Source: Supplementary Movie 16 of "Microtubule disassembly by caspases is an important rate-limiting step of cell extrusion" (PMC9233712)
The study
The authors film the pupal notum of living Drosophila, a single-layer epithelium on the back of the thorax, to ask how dying cells are expelled from the tissue and what actomyosin, microtubules and caspases do in this.

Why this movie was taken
It tests the effect of perturbing tubulin quickly and locally. A clone of cells expresses GFP-tagged alpha-tubulin plus LARIAT, an optogenetic tool (CRY2, CIBN and an anti-GFP nanobody) designed to trap GFP-tagged proteins in clusters under blue (488 nm) light. Untagged endogenous tubulin is still present. Cells outside the clone serve as controls. Pupae are about 16 h after pupal formation. One panel, two colours: magenta, only in the clone, appears to be GFP-tubulin; green, in all cells, appears to be sqh-mKate (myosin II regulatory light chain). These colours are inferred, as the related figure uses different ones. Printed clock 0 to 59 min, about 1 min per frame. Scale bar probably 10 µm, as in the related figure.

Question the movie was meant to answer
Under blue light, what happens to the tagged tubulin, the apical size of clone cells and their myosin signal, compared with neighbours outside the clone?

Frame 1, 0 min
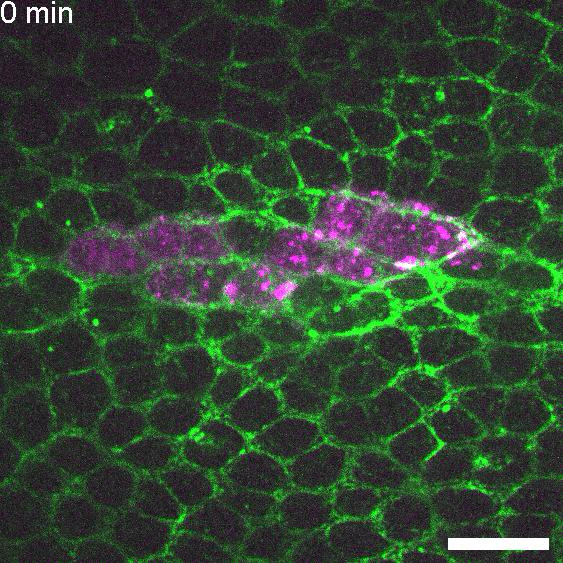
The pupal notum is a single sheet of epithelial cells joined near their apical surface, where a contractile belt of actin and myosin II pulls on each cell outline. Sqh-mKate (inferred) marks that belt here. Microtubules also fill the apical region. They may help a cell hold its apical area, by resisting compression or by carrying cargo and regulators, and work on this tissue asks whether losing them lets a cell shrink towards expulsion. The experiment probes this by trapping GFP-tubulin in LARIAT clusters in one clone, with untouched neighbours sharing the same tissue tension. Because endogenous tubulin is untagged, the microtubule network may be only partly disrupted.

At the start, roughly ten clone cells form an elongated patch and still have broad apical areas, comparable with many neighbours. Their tagged tubulin is uneven: it is mostly diffuse in the cells at one end of the patch, but already gathered into bright clumps in many of the others, some against the cortex. These could be clusters formed by the first blue exposure or stray light, or aggregates of overexpressed protein. Myosin outlines nearly every cell but varies beforehand, with thick cables in unlabelled cells beside the clone, so each cell is best judged against its own starting level.

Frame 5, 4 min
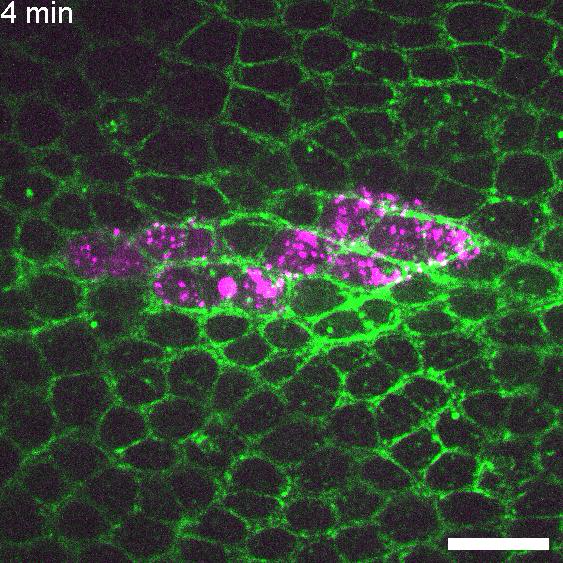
LARIAT is now gathering the tagged tubulin into clusters throughout the clone, within minutes. Small GFP-tubulin puncta multiply and brighten, and the diffuse signal between them thins. They also appear in the end cells whose tubulin was mostly diffuse at the start, though these keep a haze. This progression supports light-driven clustering, even if some of the first clumps were pre-existing aggregates. Blue light makes CRY2 oligomerise and bind CIBN, linking nanobody-bound tubulin into larger assemblies. In one cell a round cluster about 2 µm wide appears by 2 min and persists, probably through growth or merging. Clustering shows that tagged tubulin is trapped, but not how much of the microtubule network is lost.

The clone cells have not clearly shrunk, so clustering precedes any obvious apical response. Myosin looks thicker at a junction between clone cells, but also along the unlabelled neighbours beside the clone, and focus shifts across the tissue, so a clone-specific myosin response is not yet established.

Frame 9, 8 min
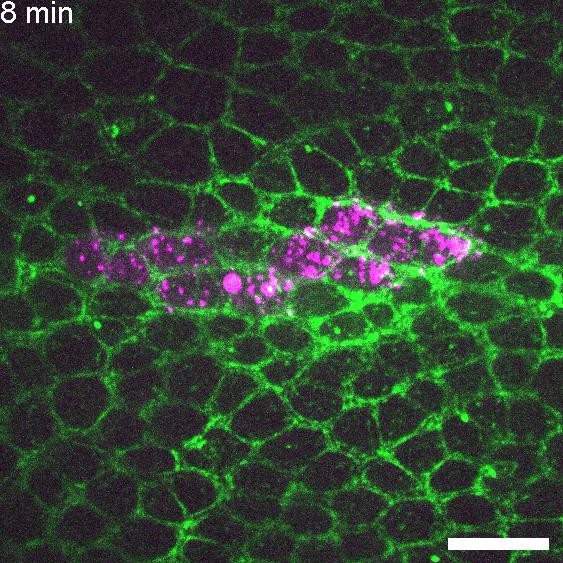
Clustering has moved from its fast opening phase into slower consolidation. In the end cells that kept a haze, the diffuse GFP-tubulin thins further and separate bright puncta stand out, so LARIAT is still drawing on the remaining unclustered pool. Elsewhere the puncta reposition without a clear rise in number, and the large round cluster persists at about its earlier size. Beside it, an irregular clump now resolves into several rounded bodies, perhaps because clusters are shifting in depth rather than breaking apart. Trapping is not complete: the clusters hold roughly half of the visible clone signal, and every clone cell keeps a haze well above unlabelled cells. That haze could be free tubulin, tubulin still in microtubules, or clusters out of focus.

The clone cells still hold their apical areas, with no shrinkage beyond the frame-to-frame wobble of their outlines. Myosin along the unlabelled neighbours fades at 5–6 min and returns by 7–8 min, probably with focus, and the thicker junction inside the clone does not build steadily. Any mechanical response therefore lags trapping or is still too small to see.

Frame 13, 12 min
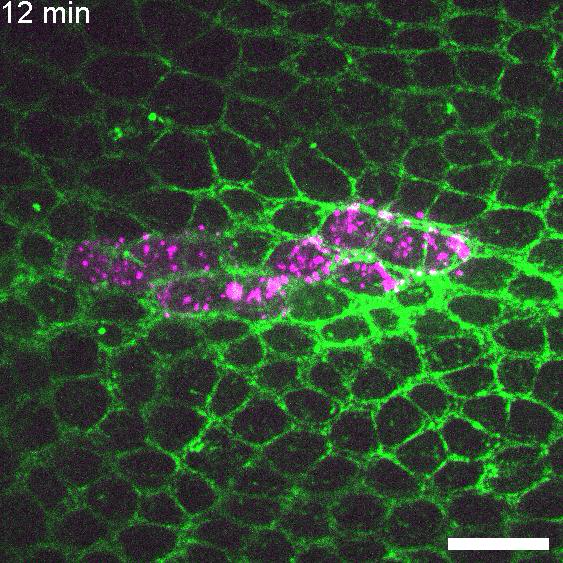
Trapping of tagged tubulin has reached a plateau, and the clone still shows no clear apical response. The clusters' share of the visible clone signal has been steady at roughly half since about 7 min. The end cells now carry discrete puncta but keep a thin haze, so a remaining pool of tagged tubulin is either not captured or lies in clusters out of focus. Elsewhere the clusters mainly rearrange. In one clone cell they gather at the corner facing the unlabelled neighbours, perhaps carried by cytoplasmic or cortical movement. The large round cluster persists, looking a little smaller and dimmer by 12 min, which a change in depth could explain.

Clone cells keep broadly similar apical outlines. The junction between the two cells at the far tip stands out as a thin myosin line from 9 min and is sharpest at 12 min. It was also visible at 1 min, so a change in focus is as likely as local strengthening. Myosin around the unlabelled neighbours is thick at 9 min, weaker at 11 and thick again at 12, while junctions farther away also sharpen. Focus or ongoing myosin pulses in control cells could explain this, so it cannot be assigned to tubulin trapping.

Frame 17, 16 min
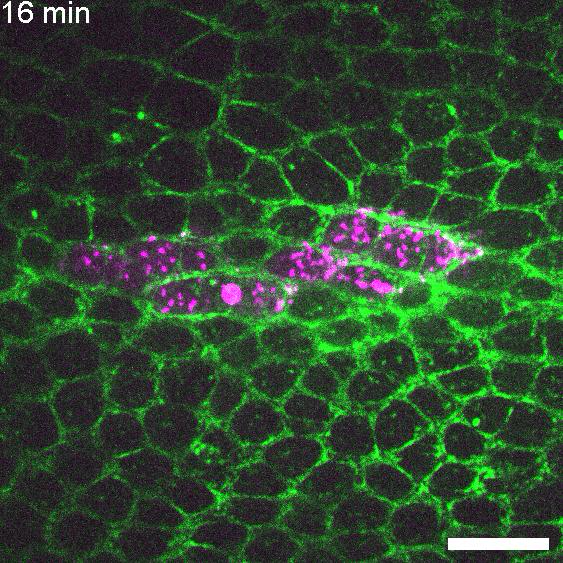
Trapped tubulin is now coarsening into fewer, larger bodies rather than recruiting much new material: the number of separate clusters has fallen by about a third from its peak near 3 min, while their share of the signal holds steady. In the clone cell whose clusters had gathered at the corner facing the unlabelled neighbours, several puncta resolve by 15–16 min into one elongated body, consistent with crosslinked clusters touching or sticking together. The large round cluster stands out again from 13 min and is at least as big by 16, so its dimming at 12 min was probably a change in depth rather than loss of tubulin. The clump beside it has scattered into separate puncta.

The clone's apical response remains unresolved: its far tip tapers to a sharper point at 16 min, but the cells have not clearly lost area. The myosin line between the two tip cells blurs again, as expected if focus had sharpened it. Myosin edges the lower row of clone cells carrying the round cluster more distinctly at 15–16 min, while the thick signal in adjacent unlabelled cells weakens. Focus or ordinary pulsing could explain both.

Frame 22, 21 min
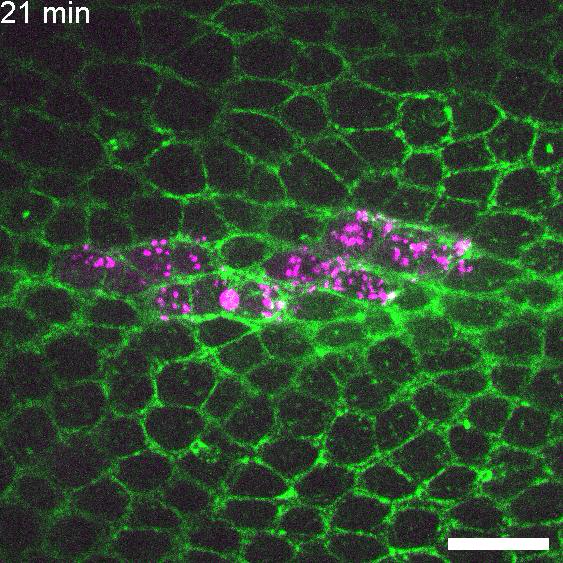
The lower row of clone cells, which carries the round cluster, begins to lose apical area: it narrows from about 61 µm² at the start to about 53 µm² at 20–21 min. Distant control cells keep their total area, so this is the first candidate response to trapping, though still small enough for focus to contribute. The rest of the clone shows no shared loss, and the pointed tip is blunter again, so its tapering was transient.

Trapped tubulin stays clustered but keeps rearranging. In one clone cell near the tip, scattered puncta draw together into a compact group by 18 min and stay close through 21. In the cells at the opposite end, several line up along one side. Cytoplasmic flow, cortical movement or cluster-to-cluster sticking could all do this. The large round cluster is stable, as expected of a well-crosslinked assembly. The elongated body looks rounded at 18–19 min and is separate puncta again by 21, so those clusters were probably only packed together or overlapping in depth.

Myosin weakens along the edge of the tip cells and in adjacent unlabelled cells, but stands out more around the narrowing lower row. The row's gain is no larger than the swings in groups of control cells, so it does not establish a clone-specific contractile response.

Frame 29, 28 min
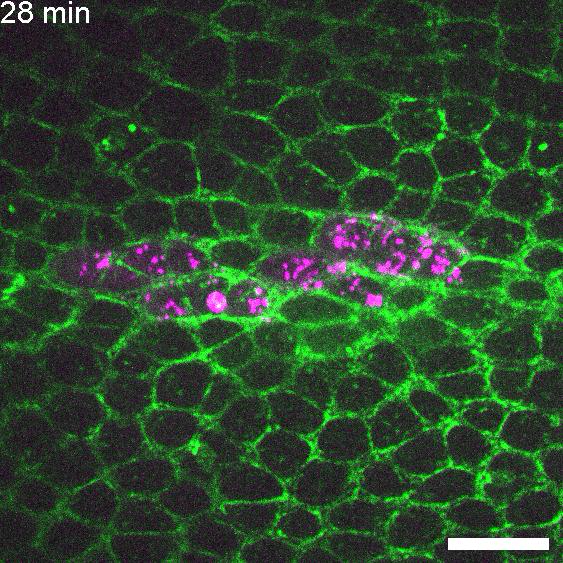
The lower row of clone cells stays narrower than at the start: it partly recovers at 23–24 min, then falls back to about 53 µm², some 14% below its initial area, while distant control cells keep theirs. The loss therefore fluctuates but does not disappear.

Tagged tubulin also gathers conspicuously in the central cell whose pointed end abuts unlabelled neighbours. Its many puncta collect at that end from about 24 min, and by 28 min a compact body dominates with few puncta around it. Crosslinked clusters may be sticking together as cytoplasmic or cortical movement packs them, or some may have left the focal plane. The large round cluster is unchanged, and short arcs of tubulin in the upper clone cells at 27–28 min could be aligned clusters or remaining microtubule bundles.

This central cell is also smaller, at about 21–22 µm² against 25 µm² until 18 min, a second possible apical loss. The other clone cells keep broad outlines. Myosin is thick around this cell, but it was already so at 21 min, and it also spreads over the apical face of adjacent unlabelled cells from 24 min. Pulsing or focus could cause that, so a clone-specific rise remains unproven.

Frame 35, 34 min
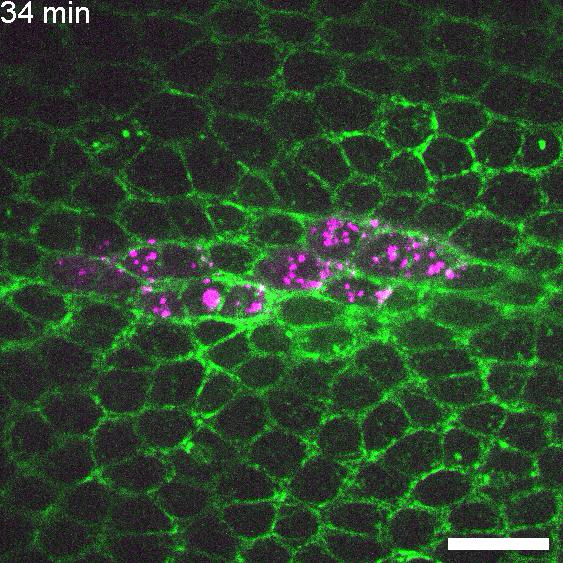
Apical loss is now progressing in part of the clone: the lower row falls from about 51 to 49 µm² between 29 and 34 min, roughly 20% below its starting area, and the central pointed cell shrinks slightly further to about 20 µm². Most other clone cells are stable, so the response is uneven, while distant control cells keep their area.

Tubulin trapping persists while clusters rearrange. In the pointed cell, the compact tubulin body stretches out along the cell by 31–33 min. By 34 min a smaller mass remains in the corner against the myosin-rich border, with separate puncta behind it, so that body was at least partly loose packing. In the upper clone cells, the short arcs of tubulin give way to rounded puncta, which favours aligned clusters over surviving microtubule bundles. Clusters also dim in the cells at the far end, perhaps through depth or bleaching.

A myosin junction between the two upper cells becomes distinct at 33–34 min, and their outer tip looks narrower. This could be early junctional recruitment or a slightly more apical focal plane. Myosin stays strong in adjacent unlabelled cells, so a clone-specific rise is still unproven.

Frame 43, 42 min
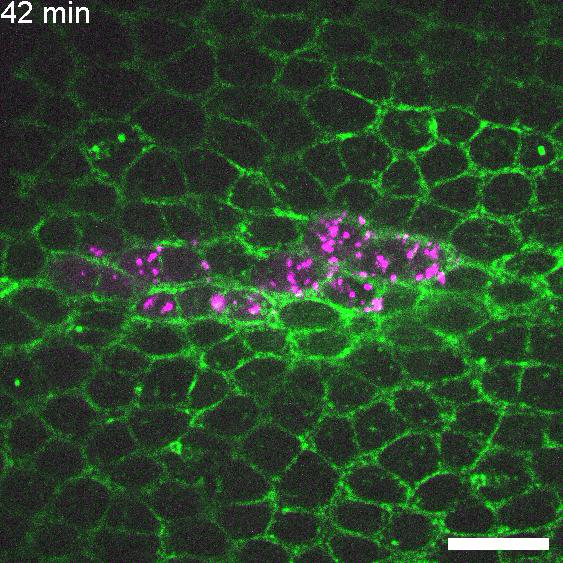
The lower row of clone cells continues to narrow, reaching about 46 µm² at 42 min, a quarter below its starting area. It thins from about 4.5 to 3.5 µm across while keeping its length, so its cells are being flattened in one direction rather than closing evenly. Distant control cells keep their total area, which makes this the clearest apical loss so far.

The loss is not shared evenly. The outer tip of the upper cells draws back by about 0.5–1 µm from 37 min, but unlabelled tissue around it drifts the same way by about 0.4–0.6 µm, so most of this is displacement of the sheet. The lower clone cell beneath the upper cells becomes rounder and deeper without gaining area, and the far-end cells stay broad. LARIAT clusters persist but rearrange; next to the round cluster, a corner clump disperses into smaller puncta.

Myosin gives no clear matching signal. The junction between the two upper cells that I noted at 33–34 min is indistinct again, so that recruitment did not last. Unlabelled neighbours show strong changes, with myosin across the apical face at 35 min and at sharper junctions by 41–42 min, probably ordinary pulsing or focus.

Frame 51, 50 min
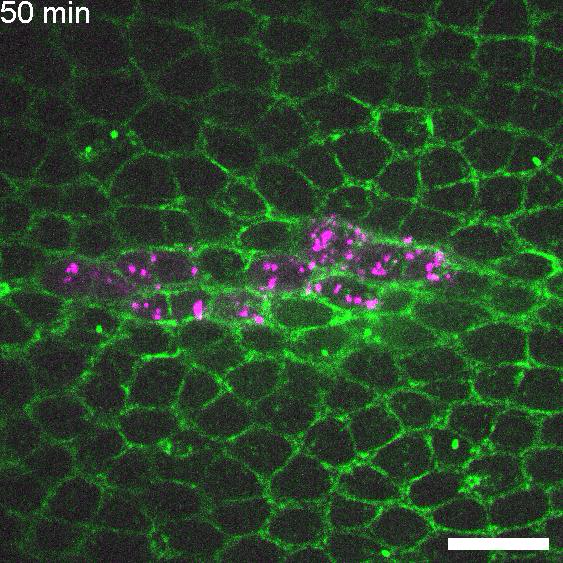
The lower row of clone cells keeps losing apical area, from about 46 to 43 µm² by 50 min, some 30% below its start. Together the clone cells now cover about 12% less apical area than at the beginning, while the summed area of distant controls is unchanged, so a slow and uneven loss has built up beneath the frame-to-frame wobble. One unlabelled cell directly beneath the row also shrinks over these minutes, so local tissue mechanics or depth may contribute. The upper tip cells hold a slightly reduced area, and the lower clone cell beneath them changes from rounded back to a flatter lens.

The clusters remain mobile. A bright one reappears in the cell at the far end from 46–47 min, so the dimming there was probably depth at least as much as bleaching. The large round cluster looks cut off on one side at 50 min, but the straight edge coincides with a seam in the image and says nothing about its shape.

Myosin thins around the unlabelled cells below the clone but sharpens along the upper cell's outer border at 49–50 min. That border could be bearing more tension, but two frames cannot separate this from pulsing or focus.

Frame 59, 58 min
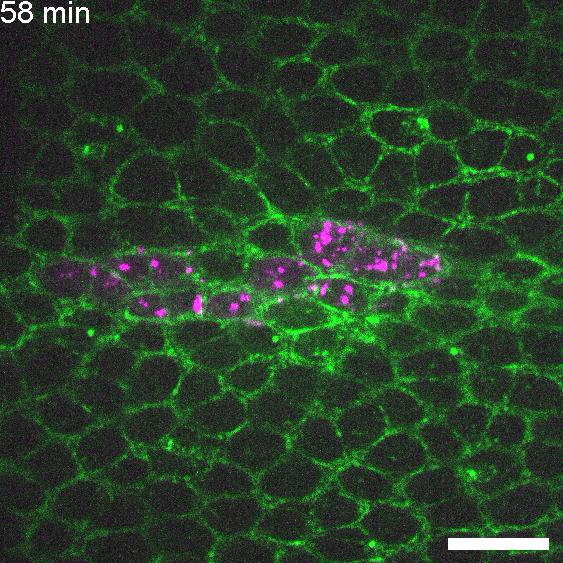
Nearly an hour after blue light began, the clone still holds its tagged tubulin in LARIAT clusters, and part of it has contracted. The lower row now covers about 41–42 µm², a third below its start, and the clone as a whole is down by about 13%, while distant control cells show no net change. Loss is not uniform: the far-end cells and one of the upper cells have not shrunk. Two unlabelled cells beneath one end of the lower row also lost about a third, so not all of the local shrinkage can be assigned to tubulin trapping.

The lower clone cell beneath the upper cells takes a rounder outline from about 53 min with a few compact clusters, without losing area. Tagged tubulin appears intermittently in the small cell profile beside it, most clearly at 57 min, suggesting that part of a clone cell is moving through the focal plane there. The upper cell's blunt tip shifts only about as far as the surrounding tissue.

The large cluster appears half-cut at 50–55 and 58 min but full at 56 min, because it sits across an image seam. Its persistence is real; the flat side is not.

The sharper myosin border I noted on the upper cell fades, while apical myosin fluctuates in the unlabelled cells below. Untagged microtubules may limit the response, but their loss was not measured here.

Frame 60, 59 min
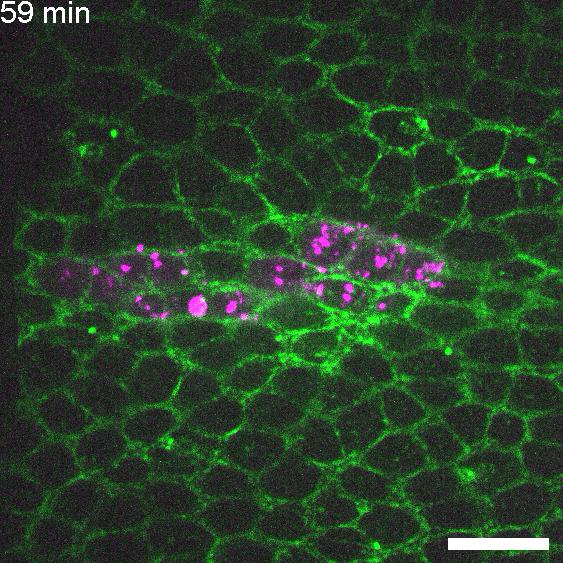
The clone ends the hour with its tagged tubulin still trapped and its lower row near its smallest apical area, about 40 µm² against 60 at the start. Trapping is thus followed by a slow apical loss in part of the clone, without any cell closing its apex or leaving the sheet. The large cluster is round again and about 2 µm wide, clear of the image seam that had seemed to cut it, so it gives no evidence of deforming.

The small profile beside the rounded lower clone cell now holds a distinct GFP-tubulin cluster inside a clear myosin outline. This profile can be followed back to the start as a cell without the GFP haze that fills the clone cells. Its tubulin therefore probably belongs to a clone cell overlapping it in depth, although a weakly labelled clone cell is not excluded. It has a smaller apex than at the start, so not every shrinking cell here is clearly part of the clone.

Myosin remains strong in the adjacent control cells and shows no matching clone-wide rise. LARIAT clearly clusters the tagged tubulin; untagged microtubules may buffer the effect.

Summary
The notum is one epithelial sheet whose cells share tension through junctional actomyosin, while microtubules may help them hold apical area. Blue light makes LARIAT crosslink GFP-tubulin in the clone. At 0 min some tubulin was already clumped and the end cells were diffuse. Puncta multiplied within 3–4 min, and from about 7 min clusters held a steady share, roughly half, of the visible clone signal; a haze remained. Clusters then moved, packed and dispersed, and their number roughly halved by 28 min, so there was net coarsening or some loss from the focal plane.

Apical area fell slowly in part of the clone. The lower row kept about 60 µm² until about 15 min, then narrowed to about 53 by 28 min, 46 by 42 and 41 by the end, a loss of a third. The whole clone lost about 13%, while distant control cells showed no net change. No cell was seen being expelled. Myosin fluctuated inside and outside the clone.

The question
The movie answers this partly. Trapping of tagged tubulin is clear (0, 4 and 12 min) and lasts to 59 min, though loss of the endogenous network is not shown. Apical area falls after trapping, with a lag of about 15 min, most clearly in the lower row (compare 0, 28, 42 and 59 min). The response is uneven: the far-end cells and one upper cell do not shrink. The clone's net loss lies at the low edge of what equal-sized patches of control cells do in this movie. Controls next to the clone shrink slightly on average, and two beneath one end of the lower row lose about a third, mostly after 35–40 min. Depth or local mechanics may therefore contribute, and one clone cannot settle the size of the effect. Myosin shows no sustained clone-specific rise: junctions inside the clone keep a nearly constant ratio to distant control junctions, and the small gain around the lower row at 20–45 min is within the control range. Many clones and a LARIAT control that clusters cytoplasmic GFP are needed.

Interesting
1. Unlabelled cells below the clone are rich in myosin from 0 min and remain so, with fluctuations and a slow decline. They could be contracting independently or responding mechanically to the clone. The enrichment is clear, but its cause is uncertain. Laser ablation of junctions and clones carrying light-insensitive LARIAT would test this.

2. The lower row narrows across its short axis while keeping its length, beside unlabelled cells that shrink later. Contracting clone cells may pull on these neighbours, or the whole strip may be sinking or compressed by the tissue. I am fairly confident of the narrowing and unsure of its cause. Depth-resolved stacks with a membrane marker, and comparison with an unlit clone, would help.

3. One cluster about 2 µm wide stays single for nearly an hour. Its apparent flattening at 50–55 and 58 min is an image seam, so its material state is unknown. Photobleaching half the cluster and fast z-stacks would show whether it is fluid or solid.

4. A small myosin-edged profile shows no GFP haze for most of the movie but contains a cluster at 59 min. Most likely a clone cell overlaps an unlabelled neighbour there; a weakly labelled, constricting clone cell is less likely. A membrane marker, deeper stacks and a caspase reporter could decide.

